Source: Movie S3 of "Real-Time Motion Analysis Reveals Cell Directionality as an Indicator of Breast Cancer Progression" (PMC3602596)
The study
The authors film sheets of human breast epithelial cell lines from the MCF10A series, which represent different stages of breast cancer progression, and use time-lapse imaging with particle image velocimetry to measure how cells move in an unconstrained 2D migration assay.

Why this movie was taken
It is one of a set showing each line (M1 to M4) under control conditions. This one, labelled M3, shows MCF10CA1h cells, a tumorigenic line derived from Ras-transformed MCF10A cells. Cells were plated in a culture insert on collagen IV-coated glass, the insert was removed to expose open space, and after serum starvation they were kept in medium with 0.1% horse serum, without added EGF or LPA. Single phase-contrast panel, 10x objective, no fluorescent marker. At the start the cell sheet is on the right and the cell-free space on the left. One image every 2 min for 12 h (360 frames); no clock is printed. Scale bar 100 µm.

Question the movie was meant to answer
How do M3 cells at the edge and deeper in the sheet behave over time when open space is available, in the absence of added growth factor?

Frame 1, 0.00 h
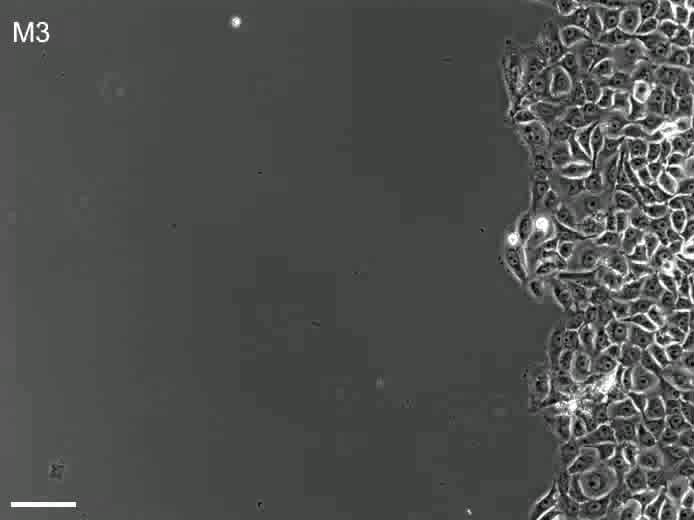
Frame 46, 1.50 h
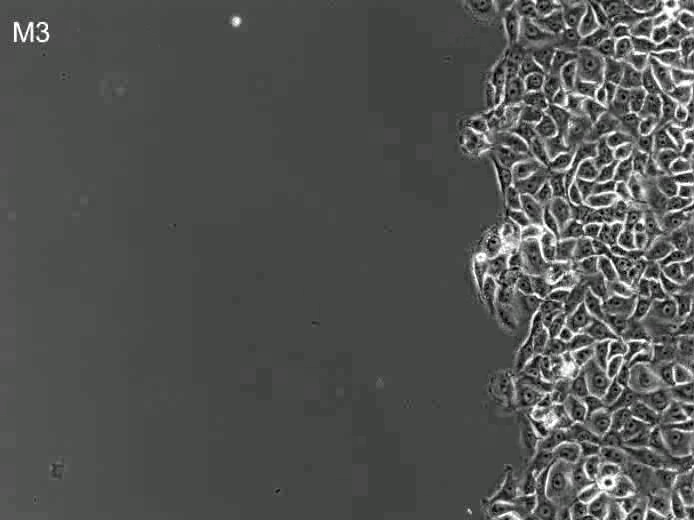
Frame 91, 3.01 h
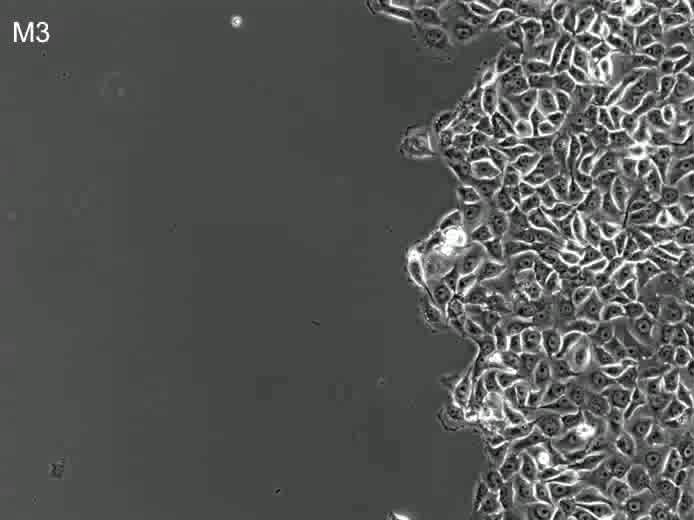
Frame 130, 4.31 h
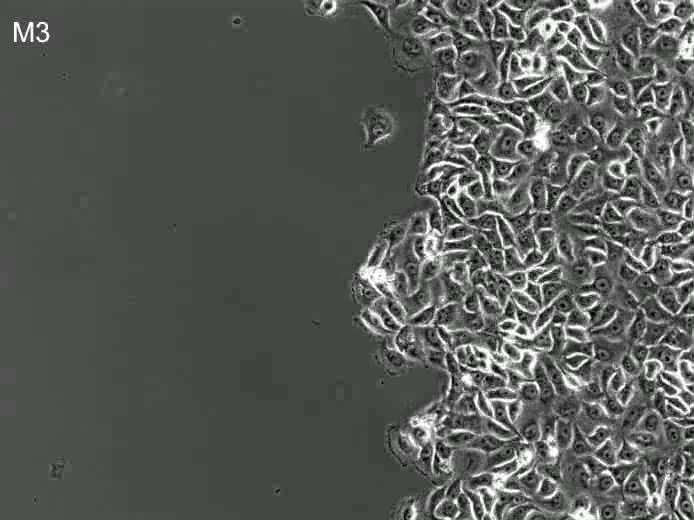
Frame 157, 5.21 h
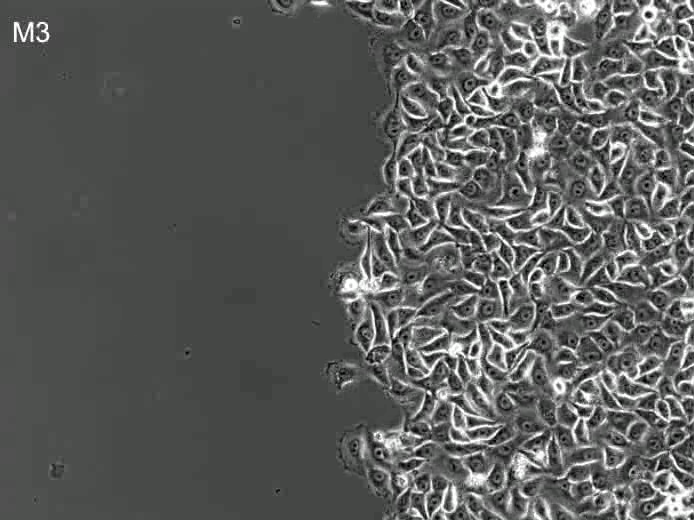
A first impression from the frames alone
The sheet changes from uniform flow to stretching flow with a density gradient. The notes' measurements put early motion at 45-50 µm/h even 300-400 µm back, but after 9 h at about 35 µm/h near the edge and 20 µm/h beyond 300 µm. The late frames show broad, flatter cells near the gap and small, bright-bordered cells at the rear. Many epithelial sheets show motion spreading inward from the edge over time; here deep cells move early and later lose coordination. Inference: stored crowding pressure or insert removal could start a common flow that fades, after which each row crawls under weaker coupling. The deep region sampled late consists of cells that entered the field later, so material history and time are mixed.

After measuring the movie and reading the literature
Tumour cell sheet starts moving together, then loosens
In this one film, a sheet of tumour-forming breast cells first flows into the gap almost as a block, then over about 12 hours it slows, loses its common direction and thins near the edge, so that cells far behind move about half as fast towards the gap as those in front.

M3 cells are a tumorigenic Ras-derived breast line. The first reader saw their sheet move as a block and later stretch, with a density gradient. The movement holds in this one movie; the mechanism is untested, since there are no stress maps, no varied density and no second M3 control.

In the first 1.5 h outward velocity is 47-50 µm/h from 60 to 300 µm behind the front. After 9 h it falls from 34-41 µm/h near the edge to 16-19 µm/h beyond 580 µm. Inner tissue slows in 6 of 6 bands of the field, and a late edge-to-deep gradient appears in 5 of 6. The slope changes sign. Fixed debris excludes drift and a known shift is recovered. Weak points: early depths beyond 300 µm are almost unseen, there is no gradient over 30-700 µm at 6-7.5 h, and the top band is reversed late.

Alignment falls at every depth, not only deep: cosine near 0.9 becomes 0.5-0.65. Near the edge cells keep almost their speed but swirl more. The density gradient, about 20% by an imperfect proxy, comes mainly from thinning at the edge.

Space and time are partly mixed, but tracers show the same inner material slowing. Beyond 500 µm no early comparison exists.

Stored crowding pressure is poorly supported: at matched density velocity falls by 18 µm/h (13 to 24), and inner and outer tracers first approach each other. Weakening coupling is unproven, because correlation length does not measurably fall; E-cadherin is nearly absent in M3 at 6 h, a single time point. A fading common drive with continued edge crawling fits best, as inference.

None of 4 other movies shows the whole pattern. M1, M2 and M4 start slowly; M2 then stays aligned. M4 with LPA flows at once and slows, but with an early gradient.

The nearest known result is the source paper's Fig. 4, which plots M3 speed and directionality from 3 to 12 h with an edge-fast gradient and slowing. It omits 0-3 h as minimal movement. Here the front moves at 42 µm/h from the start. The clip may begin after the lag: its edge is already ragged, and Fig. S1B does not date frame 1. Velocity falling and density rising away from a free edge are known. What is left is an unreported early block-like phase and slowing at matched density, in one sheet: modest interest.

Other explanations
1. Release of stored crowding pressure, about 0.15 as main cause. It predicts velocity set by density or by early expansion. Against: at matched density proxy, outward velocity fell by 18 µm/h (95% interval 13 to 24), and by 16 and 18 with two other detector settings. Tracer separation first shrank from 122 to 92 µm in about 4 h, then rose to 138. Not excluded: pressure can relax without a density change large enough for this proxy, and stress was not measured.

2. Different cells sampled late, and spatial differences already in the sheet, about 0.15. It must contribute beyond 500 µm, where there are no early data. Against it as the whole story: tracers and fixed-depth slowing.

3. Drift or PIV failure, about 0.02.

4. Weakening coupling as the cause: unproven. Fluctuations rise, correlation length does not fall.

5. The clip starts after the lag that the paper describes (about 0.4; compatible with the best reading, since it changes only what 'early' means). M3's front moves at 42 µm/h from the start against 5, 23 and 3 in M1, M2 and M4; the M3 edge is already ragged in frame 1. Fig. S1B has barrier removal and stimulation together but does not date frame 1.

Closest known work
Nearest: PMC3602596 (source, opened). Same line and assay; Fig. 4 plots the 3-12 h depth gradient and slowing. Left as new: the early flat, aligned flow without lag, edge thinning, and slowing at matched density, all from one movie.

PMC5990758 (opened in passages): velocity falls with distance from the front and rises with effective cell radius. Same: velocity and density gradients. Different: there velocity follows density regardless of distance; here it falls with time at matched density proxy.

PMC3167843 (opened in passages): an edge-led fast spreading phase, then migration with speed and straightness falling with depth; finds tension in the sheet. Different: there early submarginal motion is small or backward.

PMC9943065 (opened in passages): progressive loss of order and net velocity in MCF10A under nuclear export inhibition; different cause.

PMC13494834 (abstract opening only): confinement pressure guiding monolayer expansion.

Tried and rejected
Drift, duplicated frames and PIV bias. Shorter correlation length as evidence of weaker coupling: flat with 41 and 25 px windows. Density as the cause of slowing. Texture wavelength as a density measure: weak, 27 to 31 µm at the edge, no change deep. Absolute cell counts: detector not accurate enough. A search on MCF10 sheet PIV gave irrelevant papers.

